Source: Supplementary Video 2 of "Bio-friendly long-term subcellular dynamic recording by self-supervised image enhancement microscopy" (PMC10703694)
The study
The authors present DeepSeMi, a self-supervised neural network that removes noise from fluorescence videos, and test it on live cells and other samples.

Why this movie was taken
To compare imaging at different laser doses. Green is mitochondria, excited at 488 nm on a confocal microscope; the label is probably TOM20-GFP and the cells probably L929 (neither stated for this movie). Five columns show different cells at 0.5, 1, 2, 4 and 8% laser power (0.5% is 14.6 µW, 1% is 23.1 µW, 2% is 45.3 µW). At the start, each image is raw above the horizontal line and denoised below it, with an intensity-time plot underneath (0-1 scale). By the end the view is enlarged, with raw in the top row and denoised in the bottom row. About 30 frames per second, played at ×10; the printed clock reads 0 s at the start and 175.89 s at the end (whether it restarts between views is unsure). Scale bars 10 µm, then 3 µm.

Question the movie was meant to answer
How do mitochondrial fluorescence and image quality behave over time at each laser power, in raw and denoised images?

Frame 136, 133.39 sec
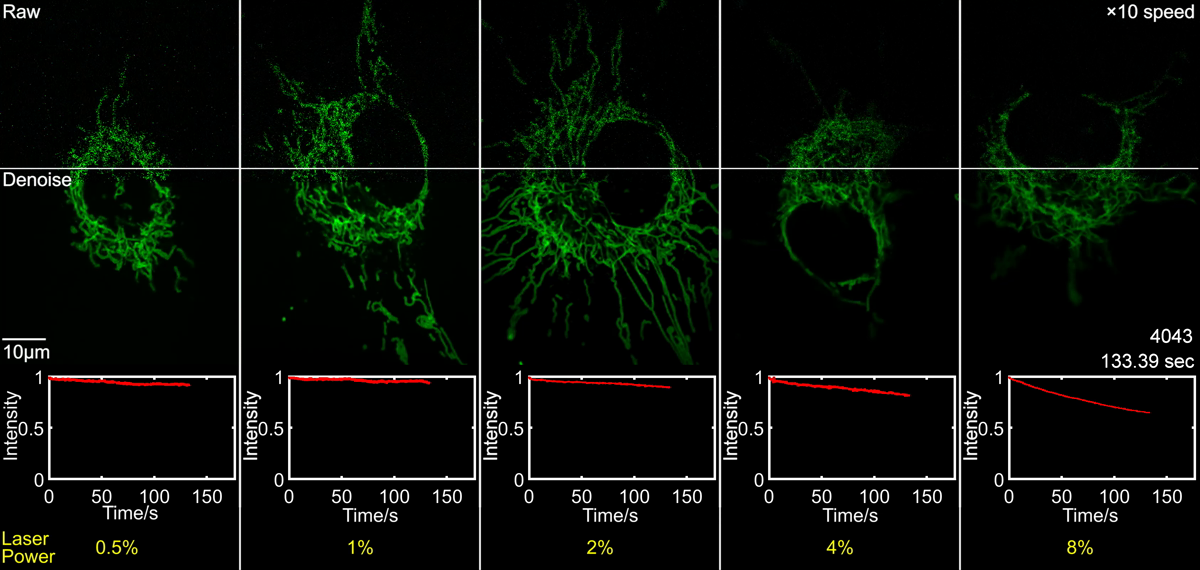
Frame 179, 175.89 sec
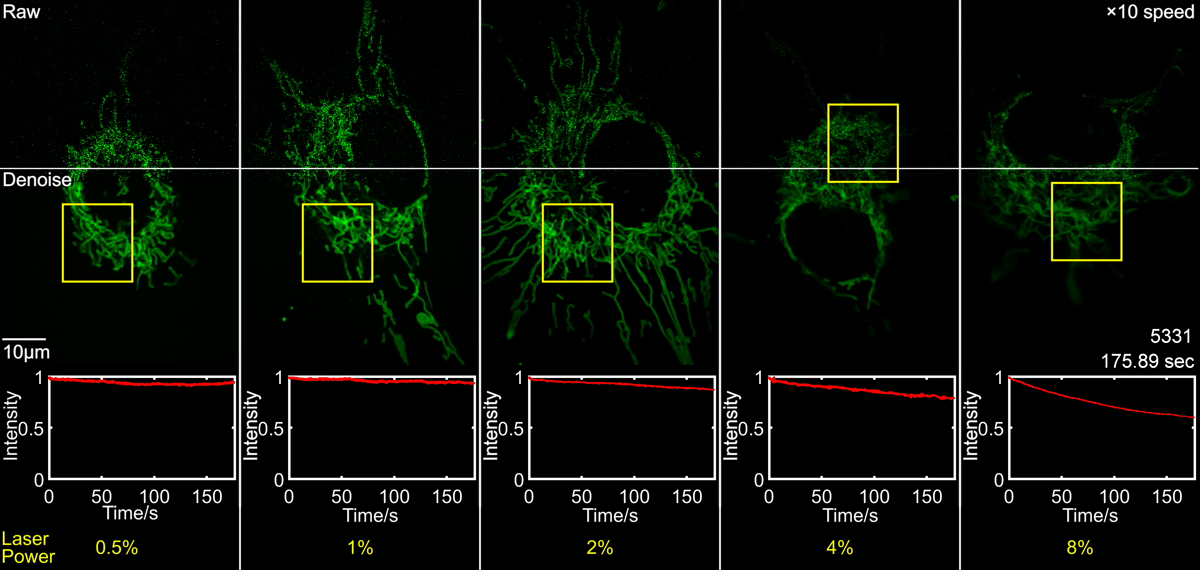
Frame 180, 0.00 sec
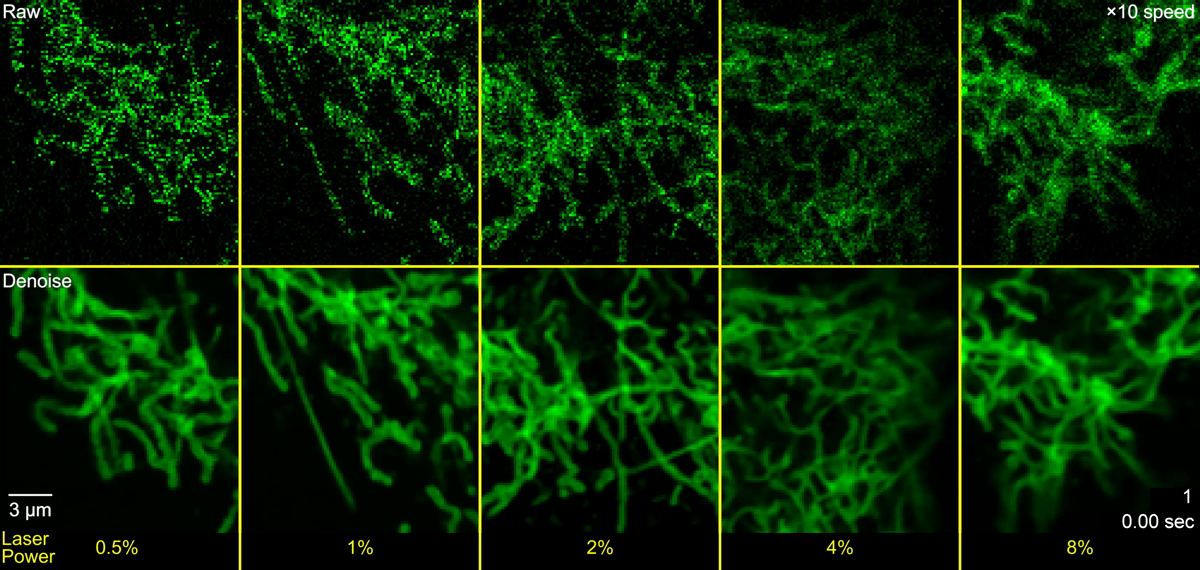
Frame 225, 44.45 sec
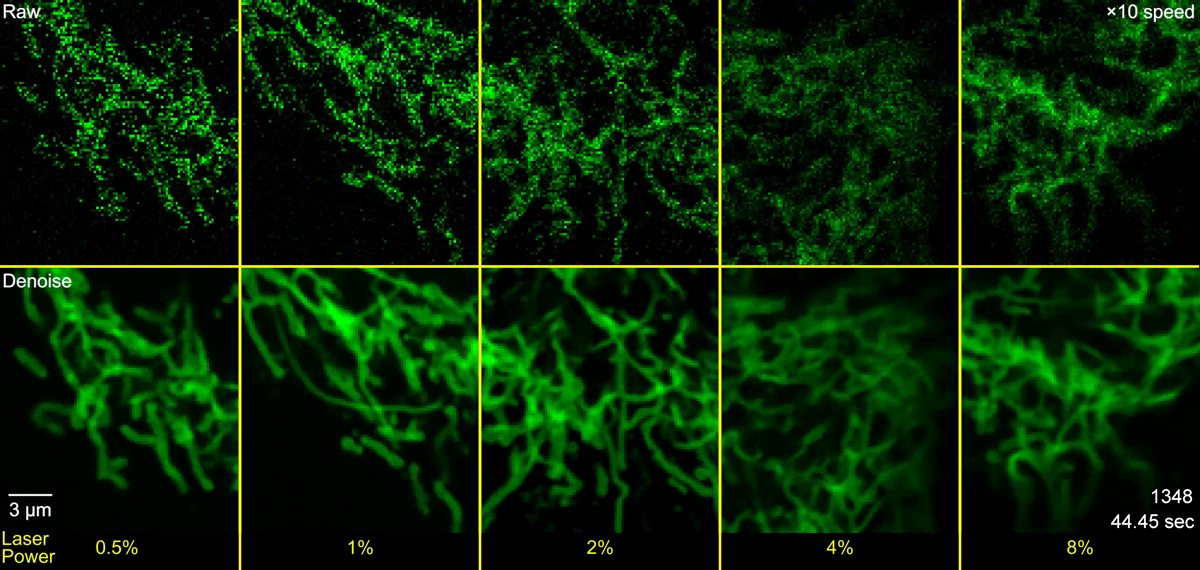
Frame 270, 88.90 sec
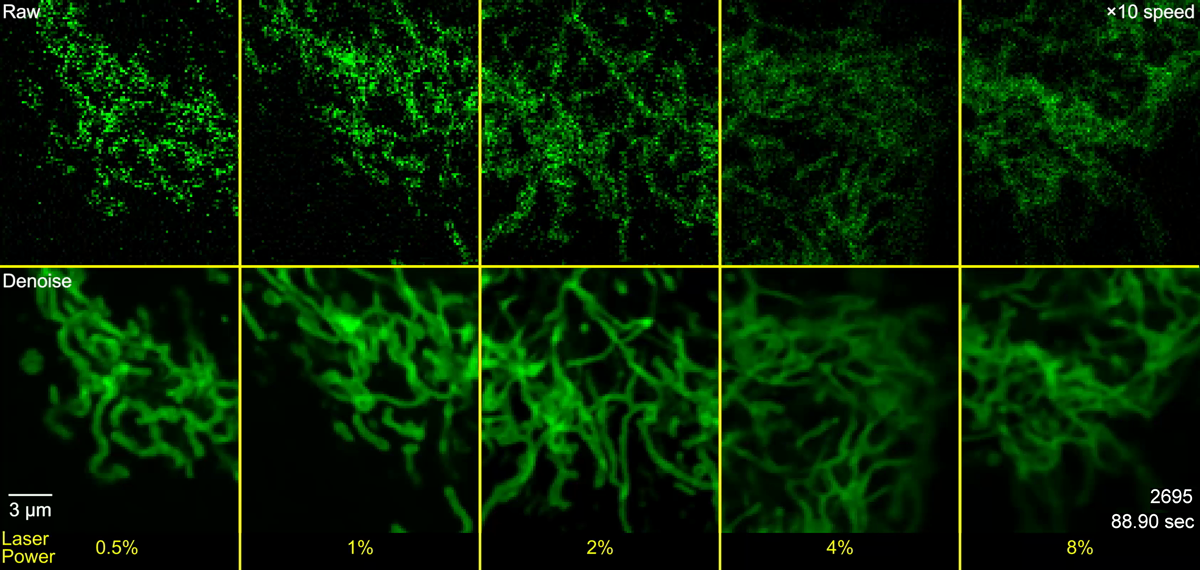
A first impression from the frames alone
Edge tubule is rerouted through a fast, straight side branch while its old limb disappears. Seen: a side branch arises part-way along the tubule at about 37 s and grows nearly straight at about 1 µm/s to some 9 µm by 44 s. The original outer limb is gone by about 43 s. Known: kinesin-driven dynamic tubulation draws thin tubules out along microtubules. Inference: growth of the new limb coincides with loss of the old one, which suggests membrane flowing from one limb to the other and not simple addition. Conserved total length would make this a mitochondrial 'change of track'.

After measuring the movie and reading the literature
A mitochondrial tubule swaps one arm for another
In one event in one cell, a thin mitochondrial tubule was drawn out sideways from its middle into a new straight arm at about 1.3 µm per second, while its old arm and coiled end shrank by a similar amount and vanished within about seven seconds.

What could not be tested comes first: nothing marks the membrane, no microtubule or motor is labelled, and there is one event in one cell. The swap of arms is seen; the flow and the motor are inferred.

A thin tubule at the edge of the 1% cell lies on dark background, so its whole length can be followed. It is unbranched for half a minute. At 33-36 s its end draws back, curls and piles up against a small separate mitochondrion; the shaft shortens to 10.5 µm and the bulb brightens.

Between 35.6 and 36.6 s a side branch appears about 6 µm from the root. It grows straight at 1.3-1.4 µm/s and measures 8.2 µm at 41.5 s. The shaft is tugged toward it into a sharp corner. The old arm lets go of the small mitochondrion, shortens from its free end and is gone by 43.5 s; the corner then relaxes into an arc. Raw frames show the same, and raw bulb signal halves, so the denoiser did not invent it.

The reader proposed conserved length. For the two arms alone this fails. With the bulb added, gain and loss match (slope -1.03, range -1.23 to -0.86) and the total is 14.7-16.2 µm. The match is approximate: the tubule had already varied by 2.3 µm unbranched, the total peaks at frame 222, and the new arm is brighter per length than the stem, which allows some supply through the root. Noisier raw bulb values give a slope near -0.9 by hand arithmetic. A tubule rising into focus would not tug the shaft or advance in order; a folded hairpin would give a slope of -0.5. Coincidence, at about 20%, is the main rival.

Most likely something, probably a motor, caught the side of the tubule and pulled, and the slack old arm supplied most of the new one.

The source paper does not report it in the passages read or in Figs. 2, 3 and 5; Supplementary Figs. 28-31 were not available. The nearest work opened, PMC7478960, already describes tubules drawn from the tip or side of mitochondria. Left as new is the using-up of a sibling arm, with a rough budget. No second case was found in two other movies, but both were sampled sparsely. The decisive test is photoconverting the old arm and watching whether its membrane crosses the junction, with labelled microtubules, with and without KIF5B.

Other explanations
1. Coincidence: new arm fed partly or wholly through the root while the old arm retracted by itself (about 20%). For: earlier 2.3 µm length changes, extra brightness of the new arm, 16.2 µm total at frame 222. Against: slope near -1, stem not lengthening after frame 218.
2. Already present tubule coming into focus (about 4%). Against: ordered tip advance and sideways pull on the shaft.
3. Old arm left focus or passed to the fragment (about 4%). Against: progressive shortening from the tip; fragment box 31.7k at frame 213 and 28.5k at 223.
4. Hairpin, shaft folded and drawn double (about 2%). Against: slope would be -0.5 and brightness doubled; the new arm is only about 15-35% brighter than the stem.
5. Denoiser invention (about 2%). Against: smoothed single raw frames show both arms, and raw bulb loss.
6. As to the puller: passing organelle or growing microtubule end instead of a motor (about 25-30%); not testable here.
7. Light damage: not excluded, though this is the 1% cell and crop signal is flat.

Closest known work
Nearest, PMC7478960 (opened by passages): KIF5B-driven mitochondrial dynamic tubulation; thin tubules extend rapidly from the tip or side of mitochondria and retract. Same: side origin, thin tubule, extension and retraction. Left as new: a side arm drawn from an existing thin tubule while its sibling arm is used up, with a length budget, in 1 event.
PMC10998583 (opened by passages): force-drawn mitochondrial tubules divide, fuse or retract to the body. Differs: no transfer to a second arm in the passages read.
PMC11494354 (opened by passages): ER as a fluid network under tension, new tubules at about 1 µm/s, junction sliding. Same physical picture; differs in organelle.
PMC6013701 (abstract only): rod-like mitochondria retract during retrograde transport; no branching.
The original dynamic tubulation paper was not found in searches, and an id tried from memory was not in the open collection; it may contain similar events.

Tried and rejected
Automatic path lengths took a detour along a brighter neighbour at frames 223-227 (21-23 µm) and were replaced by hand-traced waypoints. Conservation of the two arms alone failed; only adding the bulb closes the budget, and that bulb term was added after seeing the failure. Hairpin tested and rejected. Stem density dips about 15% in the denoised data but raw density is too noisy to claim stretching. A budget by automatic integrated signal, free of hand-placed ends, was not run. Searches found no published mitochondrial track switch of this type, but they match titles and abstracts only.

